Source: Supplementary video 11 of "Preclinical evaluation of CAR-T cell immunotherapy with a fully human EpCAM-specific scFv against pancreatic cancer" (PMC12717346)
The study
The authors build CAR-T cells, human T cells engineered to recognise the surface protein EpCAM, and test them on pancreatic cancer cell lines, spheroids, patient-derived organoids and mouse xenografts. Two versions carry different costimulatory domains, CD28 (28 CAR) or 4-1BB (BB CAR).

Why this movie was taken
It belongs to the spheroid tests. EpCAM-positive BxPC-3 pancreatic cancer cells expressing GFP (green) are mixed 5:1 with EpCAM-negative hTERT-HPNE pancreatic duct cells expressing RFP, and form one spheroid in a low-attachment well. T cells, here probably BB CAR, are added at 4 per target cell. Only bright field (grey) and GFP are shown; the RFP channel is not. GFP intensity is used as a measure of the amount of BxPC-3 cells. Single panel, imaged every 4 h for 3 days, with a printed clock. Scale bar 600 µm. The file is not labelled, so the exact video number and CAR version are not certain.

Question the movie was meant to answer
What happens over three days to the GFP-labelled cells and the spheroid when T cells are present?

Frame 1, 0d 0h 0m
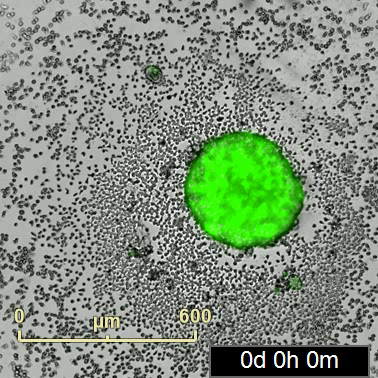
The system is a small pancreatic tumour model facing human T cells. BxPC-3 cancer cells carry EpCAM, a surface adhesion protein, and bind each other and the RFP-expressing HPNE duct cells into a compact ball. The T cells probably bear a BB CAR, whose scFv grips EpCAM. In other CAR-T work, that grip triggers a synapse, release of perforin and granzymes, cytokine secretion and division, and 4-1BB CARs form longer contacts and kill more cooperatively than CD28 CARs (PMC11721525). The experiment asks whether T cells can find, enter and destroy a dense three-dimensional target, where only the outer cells are exposed at first.

At time zero the tumour is intact: the spheroid is about 400 µm across, with a smooth, continuous border and strong GFP throughout, so abundant BxPC-3 cells are still making and holding the reporter. A companion recording of the same well that includes RFP places the HPNE cells mainly toward the centre, with scattered bodies elsewhere; the duller GFP patches do not clearly match them and may reflect depth. A few small GFP-positive clusters lie outside the main spheroid, probably cells that never joined it. The T cells are mostly small, separate and spread over the well floor. Some already touch the spheroid's edge, but they have not massed there or formed large clusters, so the frame gives no sign yet of widespread activation or killing.

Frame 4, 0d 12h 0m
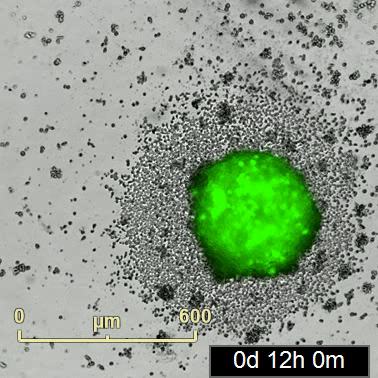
The T cells have gathered on the tumour and are starting to disturb its surface, but they have not yet depleted the cancer cells. Most of the gathering is over by 4 h, when the outlying floor has largely emptied and a dense carpet surrounds the spheroid. Settling toward the low point of a round-bottomed well could explain much of this: in companion wells where the spheroid keeps its GFP, probably with control T cells, a carpet also forms. T cells form compact clusters too, consistent with activation and adhesion, though clusters alone do not show CAR signalling.

The small GFP-positive clusters outside the spheroid are gone from the floor by 4 h, swept in or killed. A dark mass of cells gathers at one side of the spheroid by 4 h and then appears to merge with it. By 12 h the spheroid is angular, about 450 µm across, with a thin, uneven GFP-poor rim, deepest where that mass joined. The companion recording of this well shows little RFP there, so the rim is probably adhering T cells rather than HPNE growth. Small, round, GFP-bright bodies near the margin may be BxPC-3 cells losing contacts and rounding up, possibly from early attack. Total GFP has not fallen, so most BxPC-3 cells probably survive.

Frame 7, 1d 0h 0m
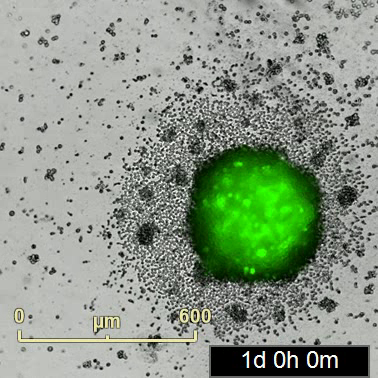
The T cells now appear to be wearing the tumour down from the outside, with displayed GFP falling by about 15% over these 12 h rather than collapsing. The broad, intensely bright BxPC-3 areas shrink to a smaller central zone and scattered spots, while the GFP-poor rim thickens and wraps almost the whole spheroid. Perforin makes target membranes leaky, so cytosolic GFP can escape and dim dying cells; that would fit this pattern, but a thicker cell coat could also block some of the light.

The whole mass grows from about 450 to 480 µm and becomes rounder, so its outline is a poor measure of tumour survival. T cells and dead cells probably supply part of the new rim, but HPNE cells appear there too: in the companion recording of this well, RFP now reaches over a third of the GFP-poor rim, including bright round bodies at the margin, and its total is still rising. That suggests HPNE cells survive while BxPC-3 signal falls. The GFP-bright, round bodies persist mainly near the margin, probably rounded cancer cells that still hold their contents. In the surrounding carpet, some T cell clusters become larger and more compact, consistent with continued activation, though merging could enlarge them without division. Substantial core GFP indicates that many BxPC-3 cells remain.

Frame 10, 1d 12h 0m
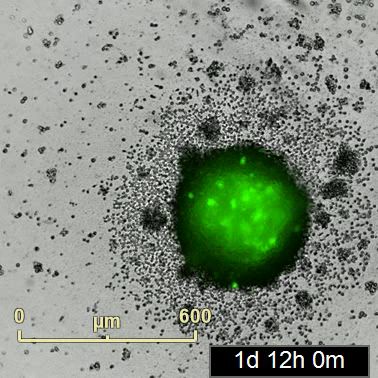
The T cells are probably still depleting BxPC-3 cells from the outside in, and faster than before: displayed GFP falls by about 25% in these 12 h. The broad bright territory contracts to a patchy core, while the GFP-poor rim deepens. The mass swells slightly, to about 490-500 µm, so cells are being added to it even as tumour signal falls. T cell clusters probably supply some of that bulk: dark masses now sit against the margin and partly blend with it, which would bring in more effectors but also shade GFP beneath them. HPNE cells supply another part, because the companion recording of this well shows RFP over most of the GFP-poor rim by 1d 12h, with bright bodies bulging at the border. EpCAM-negative cells therefore seem to persist where BxPC-3 signal has been lost.

One GFP-bright body near the edge stays bright for at least 8 h and moves about 45 µm outward relative to the spheroid's centre to the outer border, as if displaced or shed. A perforated cell should leak GFP sooner, so this one probably kept an intact membrane.

In the carpet, neighbouring clusters become fewer and larger, mainly by merging, though division may contribute. The remaining core GFP shows that killing is incomplete.

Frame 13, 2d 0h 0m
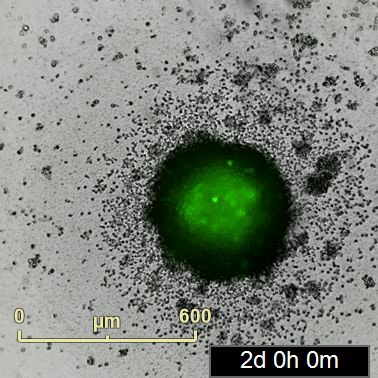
The T cells are probably still destroying BxPC-3 cells, and the tumour now looks like a dim GFP core inside a thick GFP-poor shell. GFP fades through the whole interval, by about 40%: the most intense area collapses in the first 4 h, while discrete bright spots drop out more gradually, to about half by 2d 0h. The GFP territory contracts and the dark rim deepens on nearly every side. The core dims as well as the edge, so T cells or their cytokines may be acting deeper inside; CAR-T-derived IFN-γ can kill at a distance in lymphoma work (PMC10368531). The shell is not only immune: in the companion recording of this well it contains many RFP-bright HPNE bodies. RFP also stays strong across the core, so shading alone is unlikely to explain the GFP loss, although longer-wavelength light penetrates somewhat better.

The mass stays about 500 µm across as it meets and absorbs a neighbouring T cell cluster, directly supporting cluster fusion as a source of its bulk. Two other clusters come together without joining it.

The bright body at the outer border fades within 4 h, fitting late lysis or loss from view, whereas one in the rim persists throughout. Individual cancer cells therefore probably die at different times, and survivors remain.

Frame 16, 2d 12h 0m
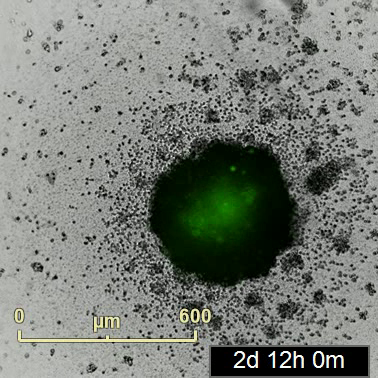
The T cells are probably still eliminating BxPC-3 cells within the core. GFP declines at a similar rate in each 4 h step, by almost half over the 12 h, leaving a faint, uneven central glow. The sharp bright spot in the core is gone by 2d 4h, perhaps because that cell lysed or moved out of focus. The GFP-bright body in the rim persists while the core dims, so uniform signal loss is unlikely, though the two may lie at different depths.

The mass remains about 500 µm wide, so the core dims without much outward growth of its shell. RFP from HPNE cells in the same core stays strong in the companion recording of this well, which also favours real BxPC-3 loss over light blocked by T cells packing inside. The round border becomes angular and scalloped, suggesting local rearrangement or loosening rather than break-up; RFP-bright bodies sit at parts of this border, so HPNE outgrowths probably contribute to its shape.

Nearby, the two adjoining T cell clusters fuse into one compact body, while another reaches the margin without being absorbed. Attachment therefore does not always lead quickly to fusion. Residual GFP suggests some BxPC-3 cells survive.

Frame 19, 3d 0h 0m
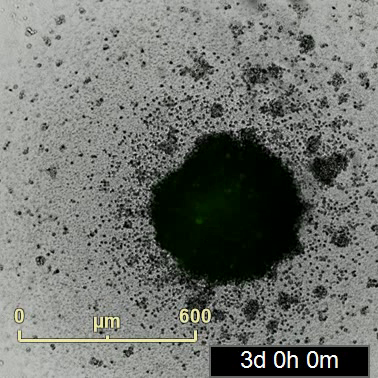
The T cells have probably destroyed most of the BxPC-3 cells by day three. The core's GFP fades at every step, leaving only a trace and a few weak points. Some cells outlast their neighbours: one core patch shrinks to a bright spot at 2d 16h and is almost gone by 2d 20h, while the long-lived body in the rim stays bright until 2d 20h and has all but vanished 4 h later. Abrupt loss fits lysis and leakage of GFP, though burial or movement out of focus could look similar.

The T cell cluster that had reached the margin is now absorbed, forming an angular bulge, so its attachment led to delayed fusion. The mass grows to about 515-525 µm, so its outline still says little about tumour survival. It is probably a mixture of HPNE cells, T cells and dead cells: the companion recording of this well shows RFP throughout the mass, with many bright bodies reaching its border. HPNE cells therefore outlast BxPC-3 cells, as expected if killing follows EpCAM, although persistent RFP does not prove that every HPNE cell is healthy. Added bulk may hide some GFP, so a few living BxPC-3 cells could remain.

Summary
CAR-T cells must reach a compact tumour, grip EpCAM and, in other CAR-T work, kill by releasing perforin and granzymes. At 0 h the BxPC-3/HPNE spheroid is intact, about 400 µm wide and strongly GFP-positive, with T cells scattered around it. Most T cells gather near it by 4 h, at least partly by settling, and by 12 h a thin GFP-poor rim, probably of adhering T cells, has formed. GFP has not yet fallen. From 12 h to 1d 12h the GFP territory shrinks inward and becomes patchy while the rim deepens, fitting attack from the outside in. From 1d 12h to 2d 12h the remaining core dims strongly, so killing has probably reached deeper cells. T cell clusters in the carpet fuse with each other, and some join the mass. By 3d only a trace of GFP remains, yet the mass is about 520 µm wide and has not broken up. A companion recording of the same well shows RFP spreading through the rim as GFP falls, so HPNE cells persist and, with T cells and dead cells, have probably replaced much of the tumour.

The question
With T cells present, displayed GFP holds for 12 h, then falls at a growing fractional rate: about 15%, 25%, 40%, 45% and 75% in successive 12 h periods, ending about 95% below its start. Early loss may be underestimated because the signal begins saturated. The spheroid darkens, enlarges and stays in one piece. Lysis with GFP leakage is the best explanation; shading alone is unlikely, because RFP in the same core stays strong, but reduced reporter expression is not excluded. This movie has no control of its own. In two companion wells of BxPC-3 spheroids, probably with control T cells, a carpet forms but GFP rises by about a fifth after the first few hours and the border stays mostly smooth, which supports CAR-dependent loss. HPNE persistence in the companion RFP recording supports EpCAM selectivity, though RFP is a measure of signal rather than health and saturates in places.

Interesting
The mass widens by nearly 30% as GFP vanishes, roughly doubling its volume if it stays spherical. Over the same time the area showing RFP about doubles, mostly by 1d 12h. HPNE growth, sorting to the surface, or better visibility as BxPC-3 cells die could explain this. T cells also contribute: companion spheroids without HPNE cells enlarge and darken when GFP is lost. Sectioning with CD3, EpCAM, RFP and Ki-67 staining would show what fills the mass.

T cell clusters fuse, and one reaches the margin at 2d 12h but is absorbed only later. Fusion is visible; that it delivers active killers is a guess. Separately labelled T cells with a calcium or granzyme reporter, compared with an EpCAM-knockout spheroid, would test this.

Some GFP-bright round cells outlast their neighbours, one in the rim until 2d 20h before nearly vanishing by 3d. They may have low EpCAM, resist perforin or simply escape contact; I have low confidence in any one cause. Confocal imaging every few minutes with a caspase or membrane-leak dye would distinguish lysis from loss of focus, and sorting late survivors would allow EpCAM measurement.

